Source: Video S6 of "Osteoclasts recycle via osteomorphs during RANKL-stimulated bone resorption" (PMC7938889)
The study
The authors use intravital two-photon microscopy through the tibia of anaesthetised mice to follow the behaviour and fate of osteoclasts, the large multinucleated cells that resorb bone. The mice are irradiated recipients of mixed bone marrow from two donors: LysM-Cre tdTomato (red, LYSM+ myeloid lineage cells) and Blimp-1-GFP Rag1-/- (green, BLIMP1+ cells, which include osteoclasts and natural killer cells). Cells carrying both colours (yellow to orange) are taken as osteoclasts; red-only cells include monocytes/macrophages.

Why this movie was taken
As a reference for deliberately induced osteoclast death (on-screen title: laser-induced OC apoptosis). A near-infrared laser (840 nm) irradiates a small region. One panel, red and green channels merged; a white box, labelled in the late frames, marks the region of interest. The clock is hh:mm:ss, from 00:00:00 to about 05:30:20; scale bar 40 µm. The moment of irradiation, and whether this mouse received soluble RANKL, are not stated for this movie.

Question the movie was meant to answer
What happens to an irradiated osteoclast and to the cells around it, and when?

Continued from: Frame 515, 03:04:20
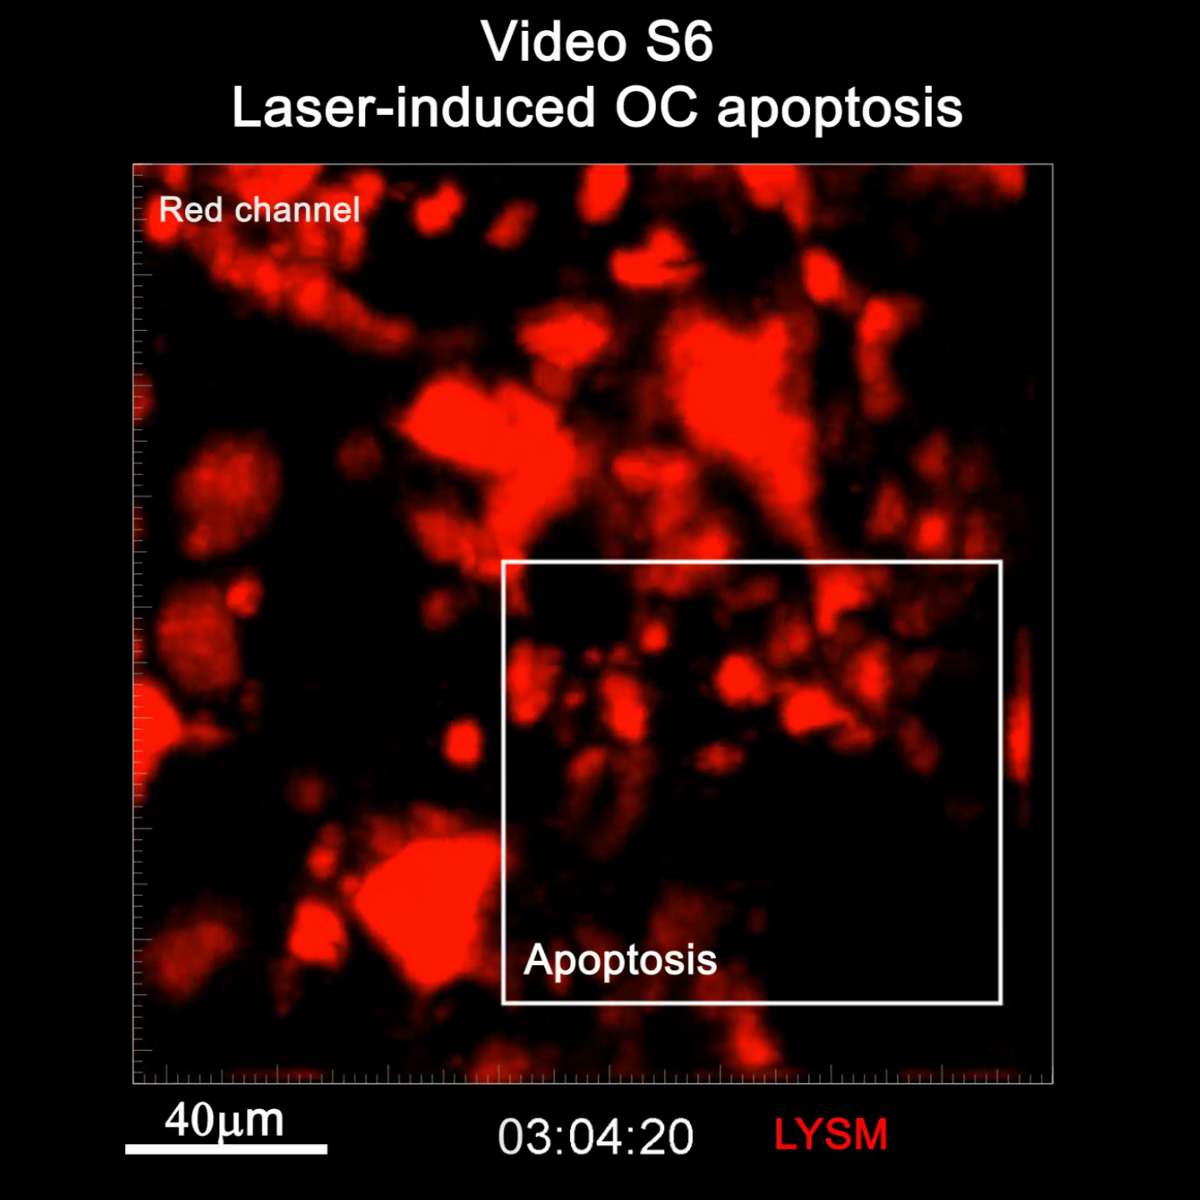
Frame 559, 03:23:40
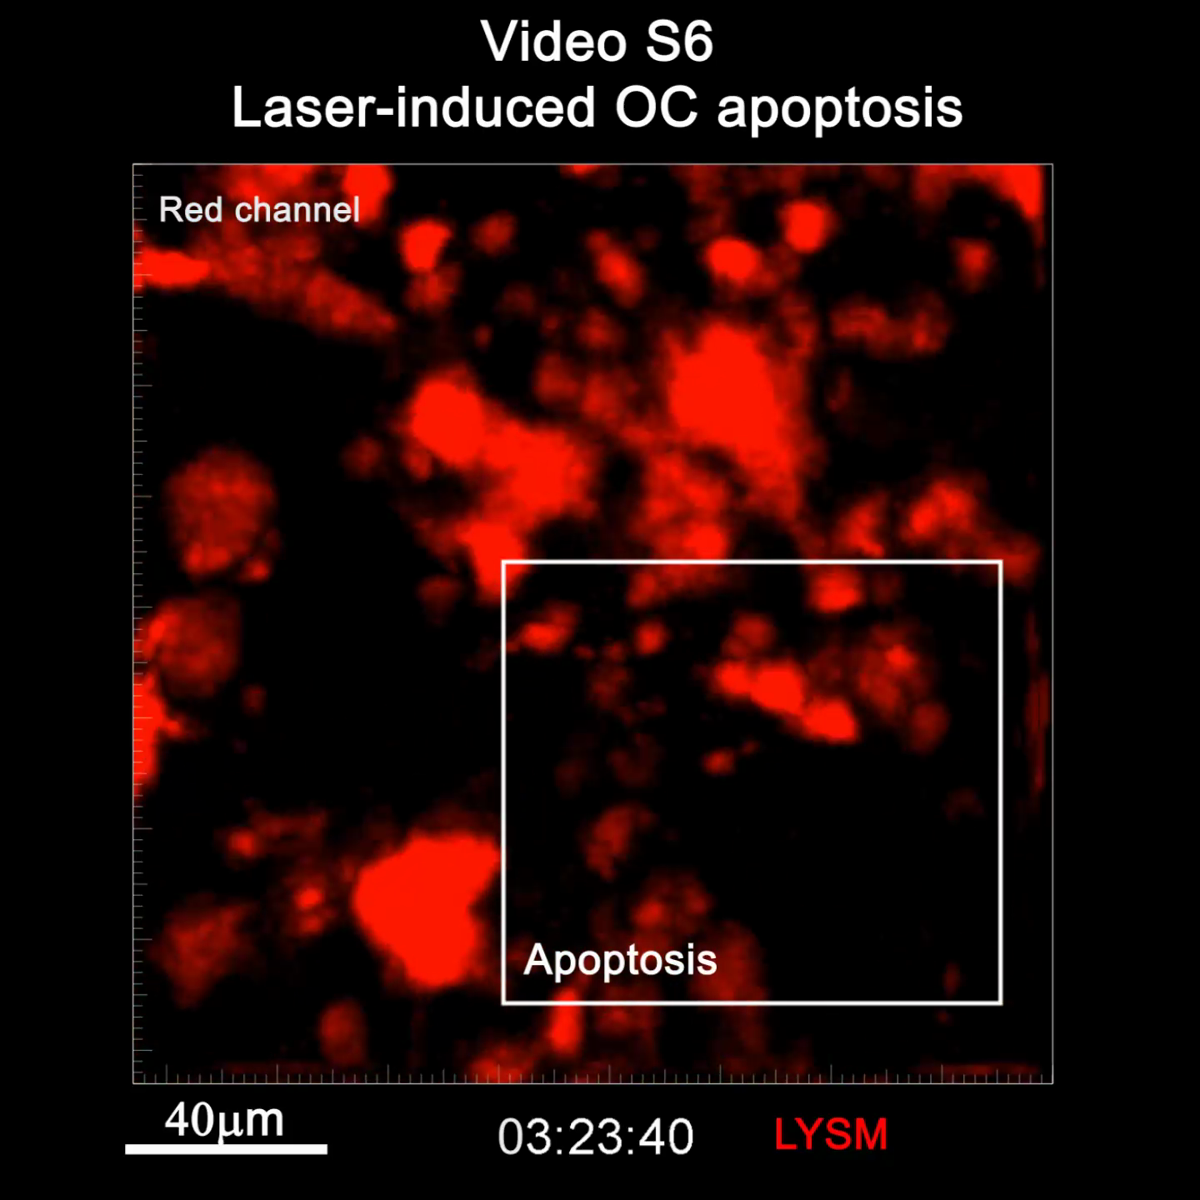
The dead osteoclast's remains now disappear fastest: the bright LYSM area where it lay drops from about 160 µm² at 184 minutes to about 50 by 198, roughly an hour after its surface first broke up. The lower osteoclast keeps its brightness throughout, so bleaching or a general change in depth cannot account for this. Loss is uneven. The largest piece on the side nearer the lower osteoclast dims from about 190 minutes and is nearly gone by 201, and several neighbours fade too, while a small bead below the main cluster barely moves. Fading in place suits digestion inside phagocytes or leakage of tdTomato.

Two bright central pieces keep almost the same positions until 203 minutes. In the last step, as the view jumps, they are replaced by one elongated body about 28 µm long; a depth change or an arriving cell is likelier than pieces gathering within 40 seconds. Beside it, a dim mottled LYSM+ patch with a brighter spot resembles a debris-laden macrophage, but engulfment is unresolved.

Outside the box, the upper right osteoclast narrows and its tail dims, yet it stays whole. The upper left one regains its bright lower lobe, supporting remodelling or focus over spreading death. LYSM+ cells keep regrouping around the solid lower osteoclast.

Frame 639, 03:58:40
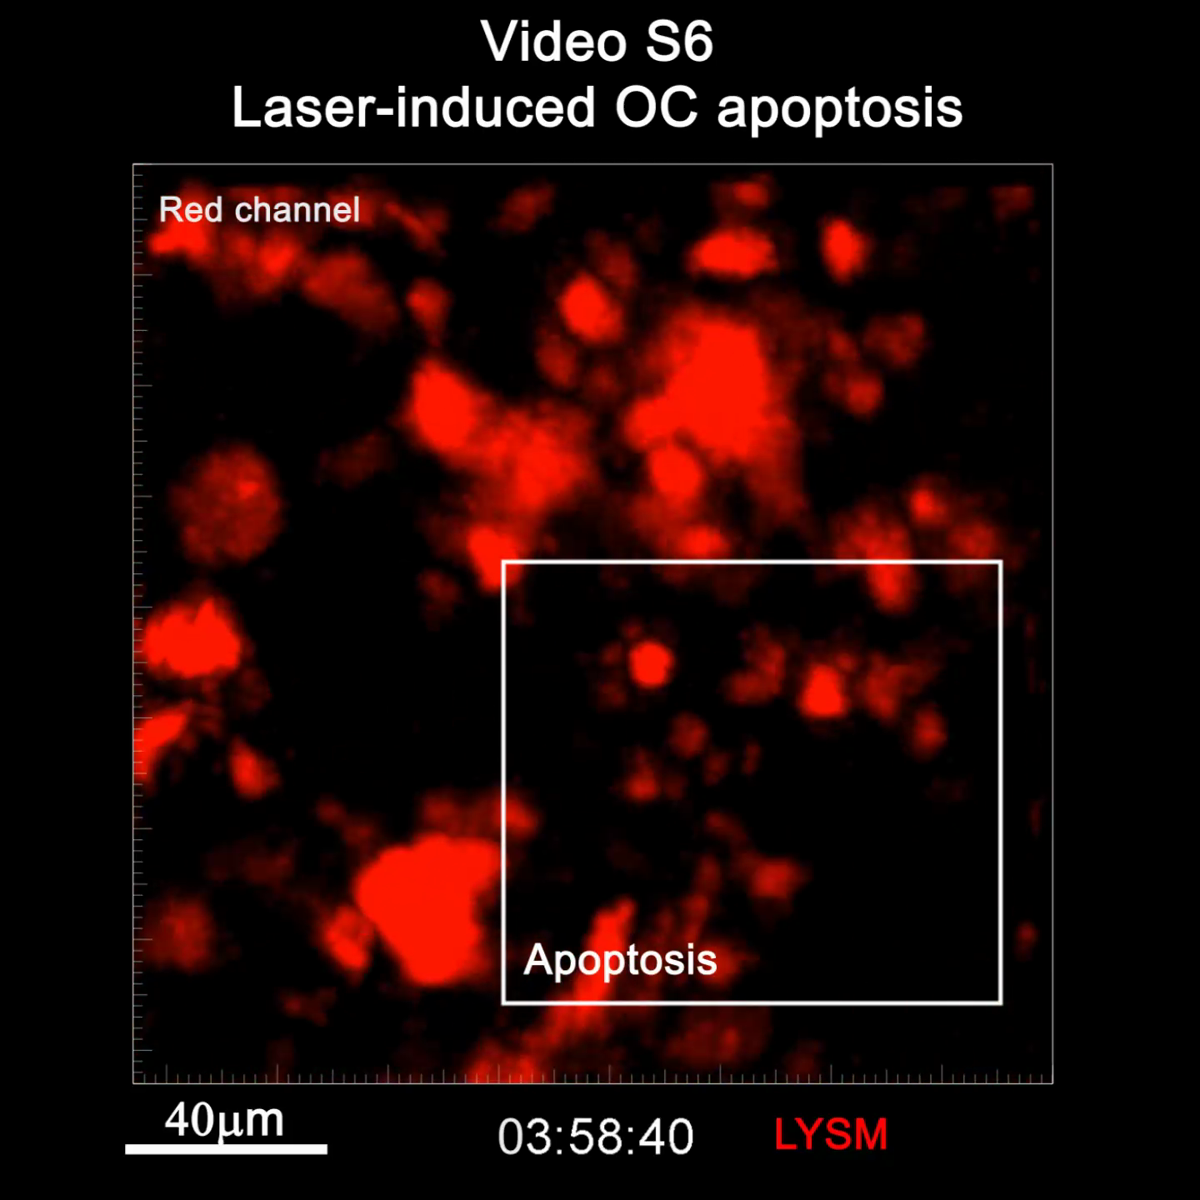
The dead osteoclast's remains are reduced to a few bodies, and small LYSM+ cells now occupy part of its place. The spray of fine beads at 209 minutes is almost gone by 221, which suits phagocytosis or breakdown. The 28 µm body compacts by 209 minutes, forms a chain of lumps by 221 and ends as a bright body of about 9 µm, about 14 µm further toward the dim mottled patch. That patch stays beside it throughout. A spread macrophage holding or drawing in a leftover piece would look like this, but so would a small cell sitting against it, and no engulfment is resolved.

One bright rounded cell enters the emptied area from the side of the upper osteoclasts, distinct from about 220 minutes, and creeps about 13 µm deeper by 239, less than 1 µm per minute. That slow advance suits a monocyte or macrophage, possibly foraging, rather than a cell merely passing. Other small bodies spread through the area, probably incoming myeloid cells rather than new debris.

The lower osteoclast stays solid. LYSM+ cells shift around the two upper ones, whose main bodies survive, so overt fragmentation remains confined to the irradiated cell.

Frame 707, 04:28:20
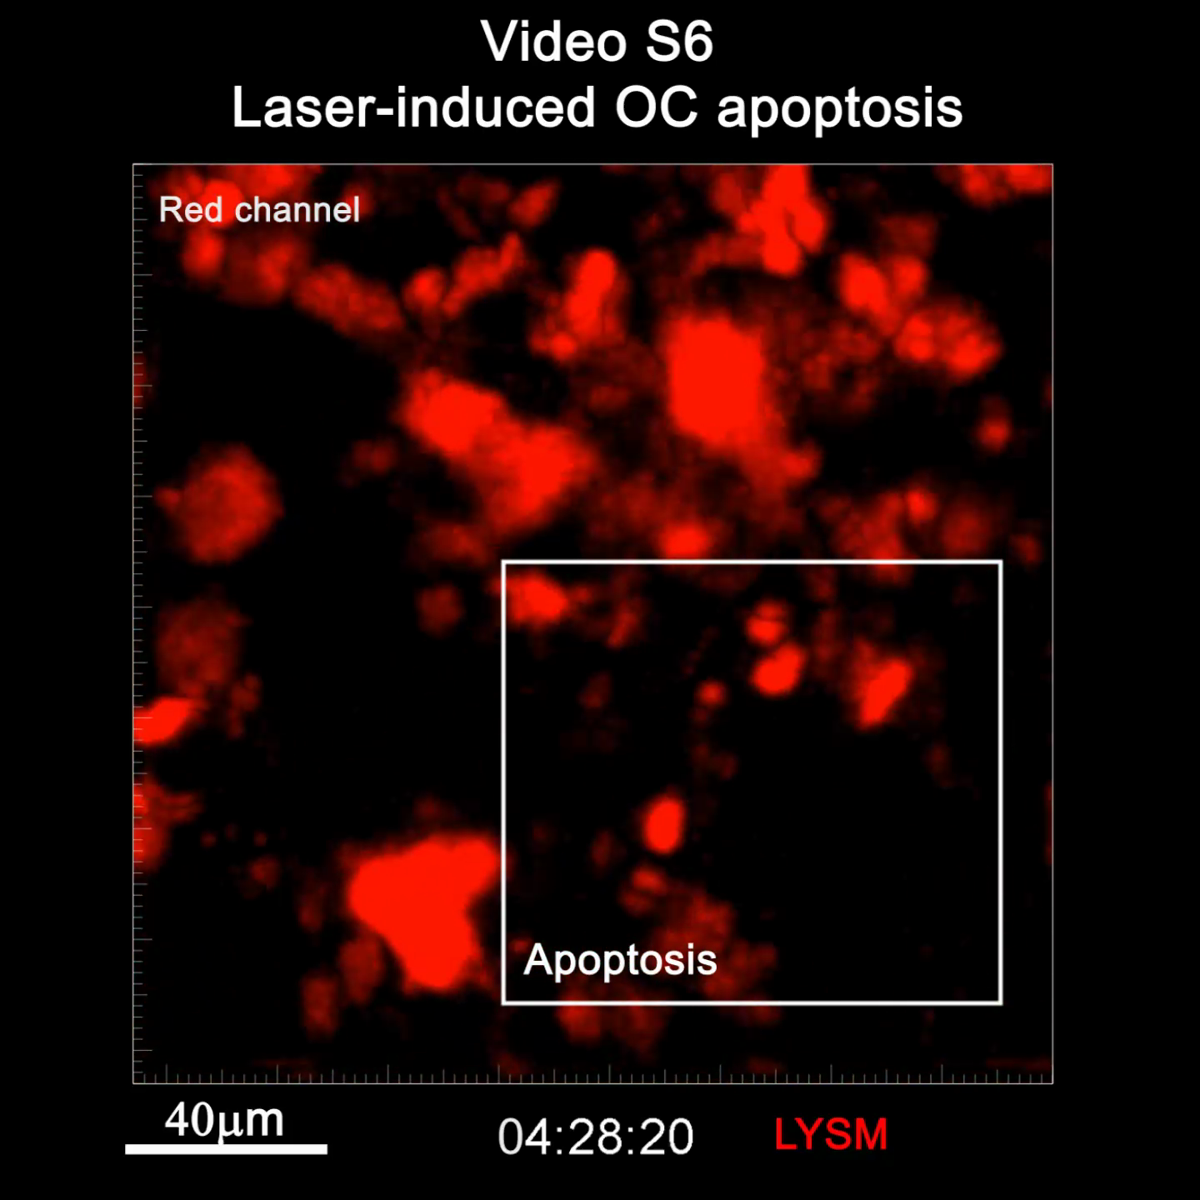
The dead osteoclast's site is almost cleared of debris, and LYSM+ cells linger in it as well as pass through. Where the fragments lay, bright LYSM signal falls close to zero by about 254–261 minutes, consistent with digestion or dispersal. The bright rounded cell that entered earlier creeps on until about 252 minutes, having covered about 24 µm in half an hour; a bright body near that spot at 257 may be the same cell, but none remains by 264. Such slow movement through the debris suits a foraging monocyte or macrophage, though feeding is not resolved. The bright body beside the mottled patch also persists to the end of the interval, so one candidate remnant or attached cell outlasts the rest.

Another bright body, about 8 by 11 µm, appears in the emptied area at 267 minutes, in the same step that changes the whole view; it may have come into depth rather than crawled in. No replacement osteoclast is seen.

The upper right osteoclast loses its side lobe by about 248 minutes and becomes compact but unfragmented. Contraction or departure of overlying cells could explain this. LYSM+ cells crowd its far side by the end, so traffic is not confined to the dead cell. The lower osteoclast stays solid.

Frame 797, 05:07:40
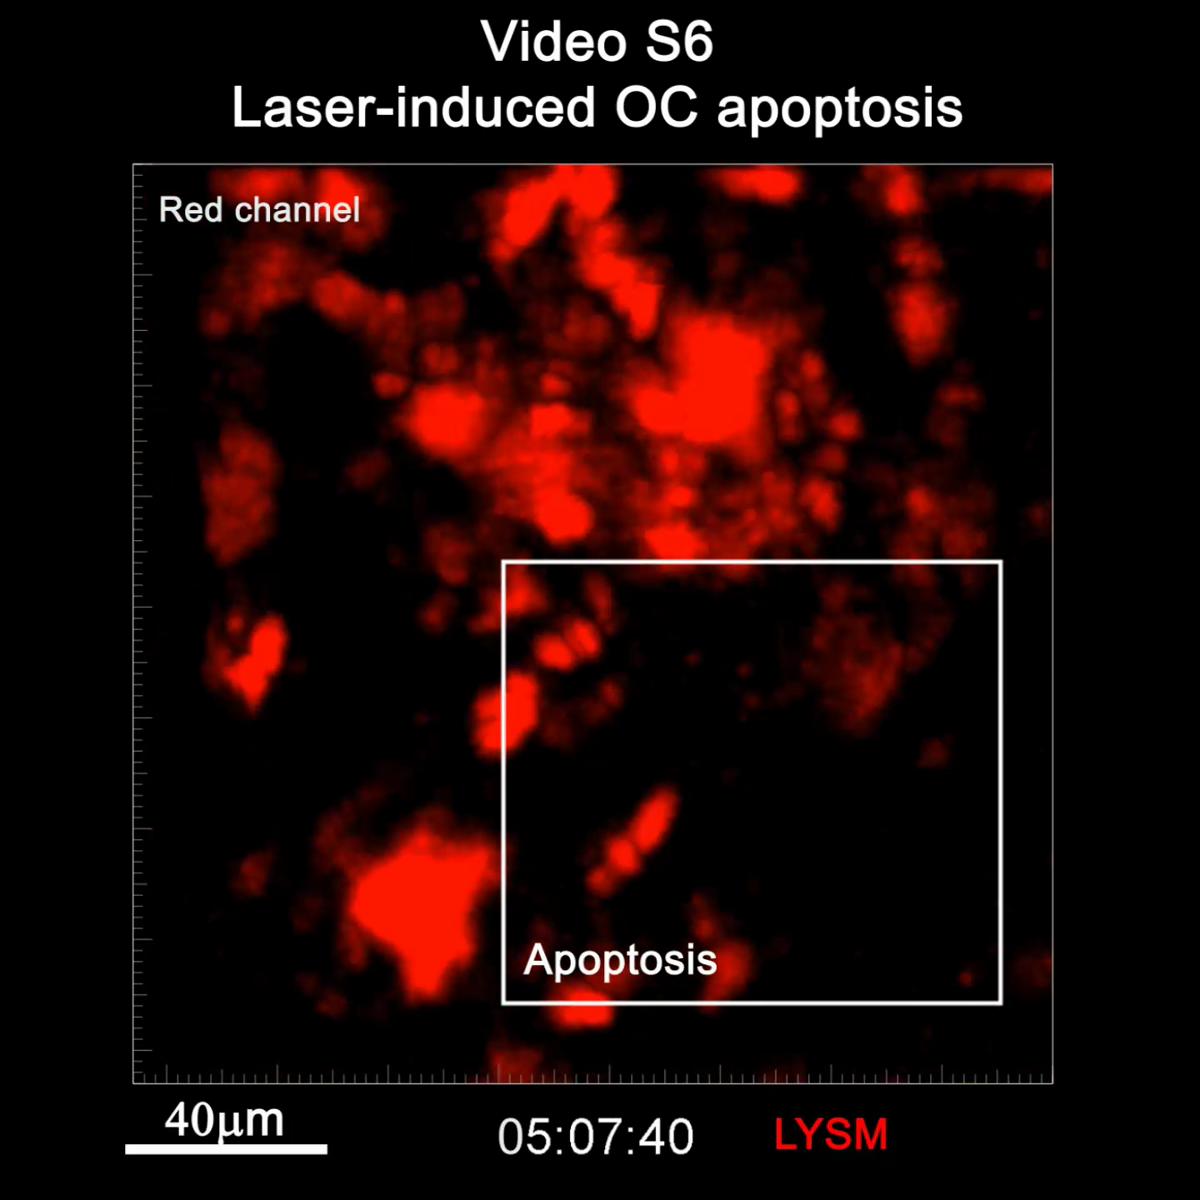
The place of the dead osteoclast stays largely empty, with LYSM+ cells crossing its edges and a few settling, and no new osteoclast forming. Bright bodies in its upper part change position until about 281 minutes and are gone by 288, as expected of crawling neutrophils or monocytes. Others then appear along the side facing the upper left osteoclast. The bright body first seen at 267 minutes does not pass through: apart from a dim, lumpy spell at 281–285, LYSM+ signal stays within about 5 µm of the same spot to 302, which favours one sedentary cell, although replacement during that spell is possible. It ends as part of a segmented body about 27 µm long; a second cell joining it or scan motion could make the segments.

A faint mottled LYSM+ patch keeps its place through the interval and is easiest to see once the brighter cells leave it. It may be a resident, spread macrophage, but no engulfment is resolved.

The upper right osteoclast keeps its solid core while a side lobe comes and goes, favouring transient neighbours over the contraction I suggested. The upper left one looks lumpier at the end, when the field shifts, so death there is unproven. The lower one stays whole.

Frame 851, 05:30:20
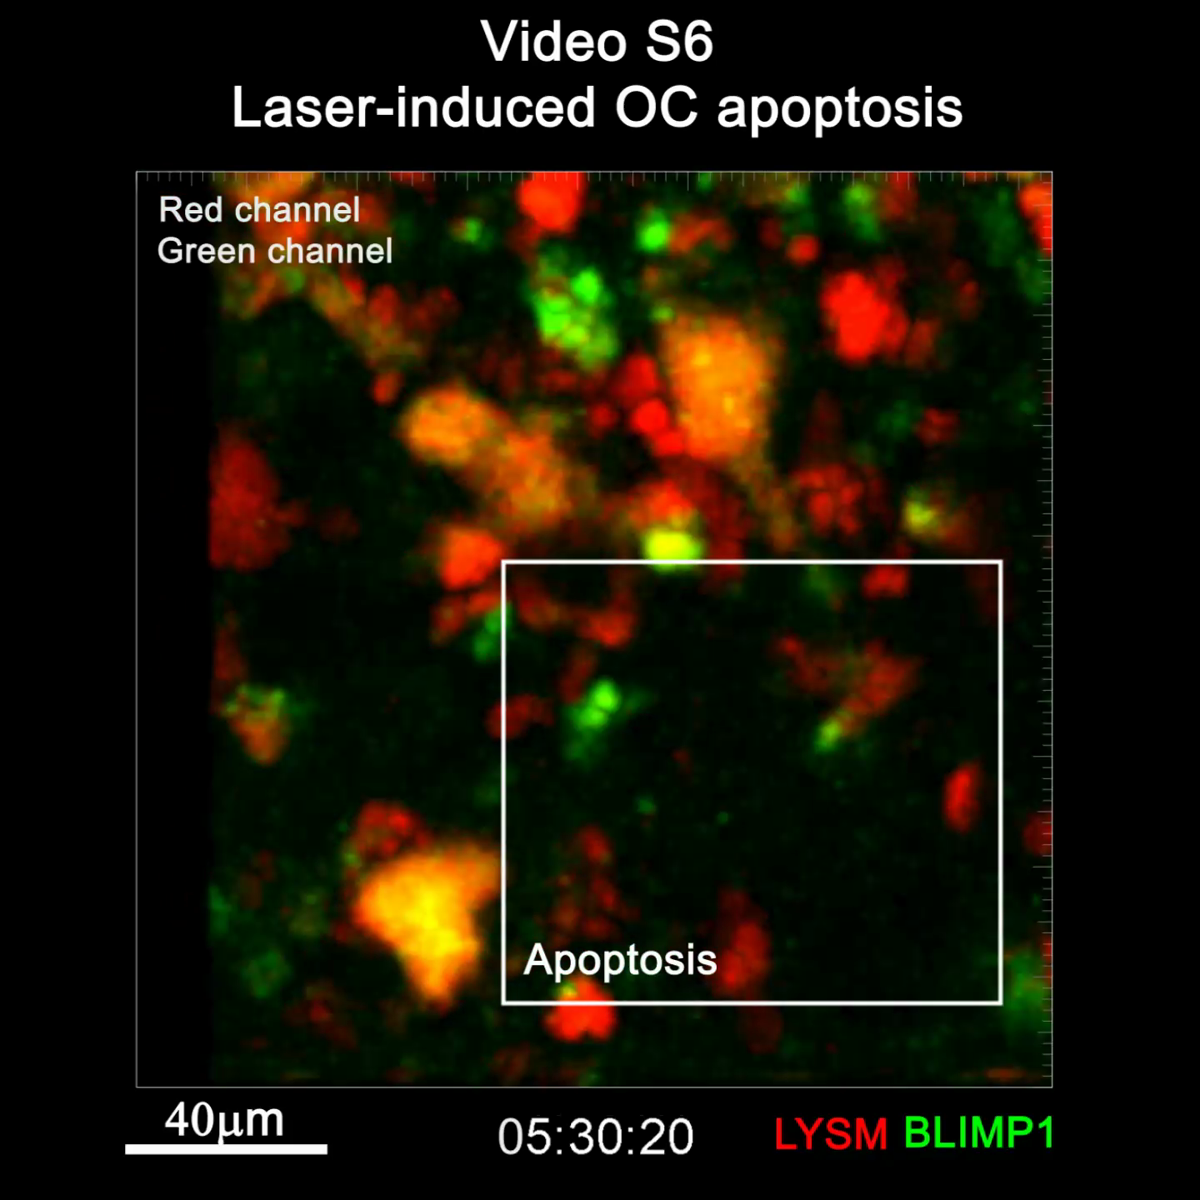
The irradiated osteoclast is gone at the end, about 2.8 hours after it came apart, and nothing has replaced it. With BLIMP1-GFP shown again, no large double-positive body remains in its place. Loss of both markers suggests true removal of the cell rather than fading of LYSM-tdTomato alone.

The site remains open to traffic. The segmented LYSM+ body separates within four minutes: its upper part stays within about 6 µm of the same spot to about 320 minutes and then fades, while the lumps below it shift, so a sedentary cell and moving visitors were probably both present. Another bright LYSM+ cell hugs the edge of the mottled patch, is distinct by 323 minutes, returns against it, then leaves at about 327; it travels roughly 25 µm in seven minutes, a neutrophil- or monocyte-like pace. The mottled patch persists as an elongated cell beside a GFP spot; it may be a macrophage, but no engulfment is resolved. Small BLIMP1+ cells, perhaps NK cells, also lie there, but their arrival went unseen.

The three osteoclasts outside the box remain whole and double-positive, so the upper left one's lumpiness was not death. The upper right one's side lobe proves to be LYSM-only cells touching it. Death stayed local, although the irradiation time is still unknown.

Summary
Osteoclasts are bone-resorbing cells made by fusion of myeloid precursors; LYSM-tdTomato and BLIMP1-GFP from different donors together suggest shared cytoplasm. Here one osteoclast dies among three that survive. It keeps a solid body and branching arms through 49 minutes, then loses arms between about 64 and 128 minutes, although neighbours also lose arms, so this alone is not death. Its core holds at about 360 µm² until 143 minutes, just after a rounded LYSM+ cell has pressed against it, then falls to about 200 by 148; it lies in separate pieces from 159. Many stay bright at first, so membranes probably still hold cytoplasm, as in caspase-driven apoptosis; caspases were not imaged. Bright label where it lay falls by about 90% between 157 and 198 minutes while the lower osteoclast does not dim, and is almost absent by 261. Uptake by phagocytes is likely, but engulfment was never resolved. By 05:30:20 no double-positive osteoclast has replaced the lost one, while the three others remain whole.

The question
The movie answers partly. The boxed osteoclast fragments and disappears: its body is intact at 01:12:40, breaking up at 02:31:20, reduced to scattered remains at 03:23:40 and absent at 05:30:20. The surrounding osteoclasts do not fragment. LYSM+ cells enter the site, but the number of small LYSM+ bodies around the target shows no sustained, selective rise before breakup; later counts mix cells with fragments, so recruitment is unproven. Pieces fade largely in place, and none is seen growing into or rejoining an osteoclast. In the same paper's fission movie (Video S5), by contrast, some daughters, including the largest, stay bright and whole more than 45 minutes after separation. "When" is answered only on the clock: without the irradiation time, the delay from injury is unknown. The view also steps abruptly several times (for example at 24, 49, 129, 204, 267 and 308 minutes), so changes first seen at those moments are weak evidence. The laser as cause rests on the title and on death being confined to the box.

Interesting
1. The surviving osteoclasts also lose branches and become compact, and the upper right one ends more orange because its tdTomato falls while GFP holds. A steady-state osteoclast in Video S2 keeps its branches for 101 minutes, whereas soluble-RANKL-stimulated ones in Video S3 round up. RANKL exposure, long anaesthesia or light could act here; bleaching and depth contribute. Confidence is moderate for the shape change, low for cause. Test by imaging unirradiated mice with and without RANKL, with full-depth stacks.

2. Most bright debris goes within about 40 minutes of fragmentation without a visible debris-filled phagocyte. A mottled LYSM+ patch stays beside the last bright body, and one rounded cell creeps 24 µm through the debris in half an hour, so both are candidates; leakage is the alternative. Confidence is high for clearance, low for mechanism. Test with a macrophage reporter, a pH-sensitive cargo label, and macrophage depletion or MerTK blockade.

3. A rounded LYSM+ cell meets the osteoclast one to four minutes before its surface becomes ragged. Dying cells release signals that attract phagocytes (PMC10474042), so it may be responding, but similar cells crossed the osteoclast harmlessly at 84–89 minutes. Confidence is low. Test by repeating the irradiation with a known start time and separate neutrophil and macrophage labels.

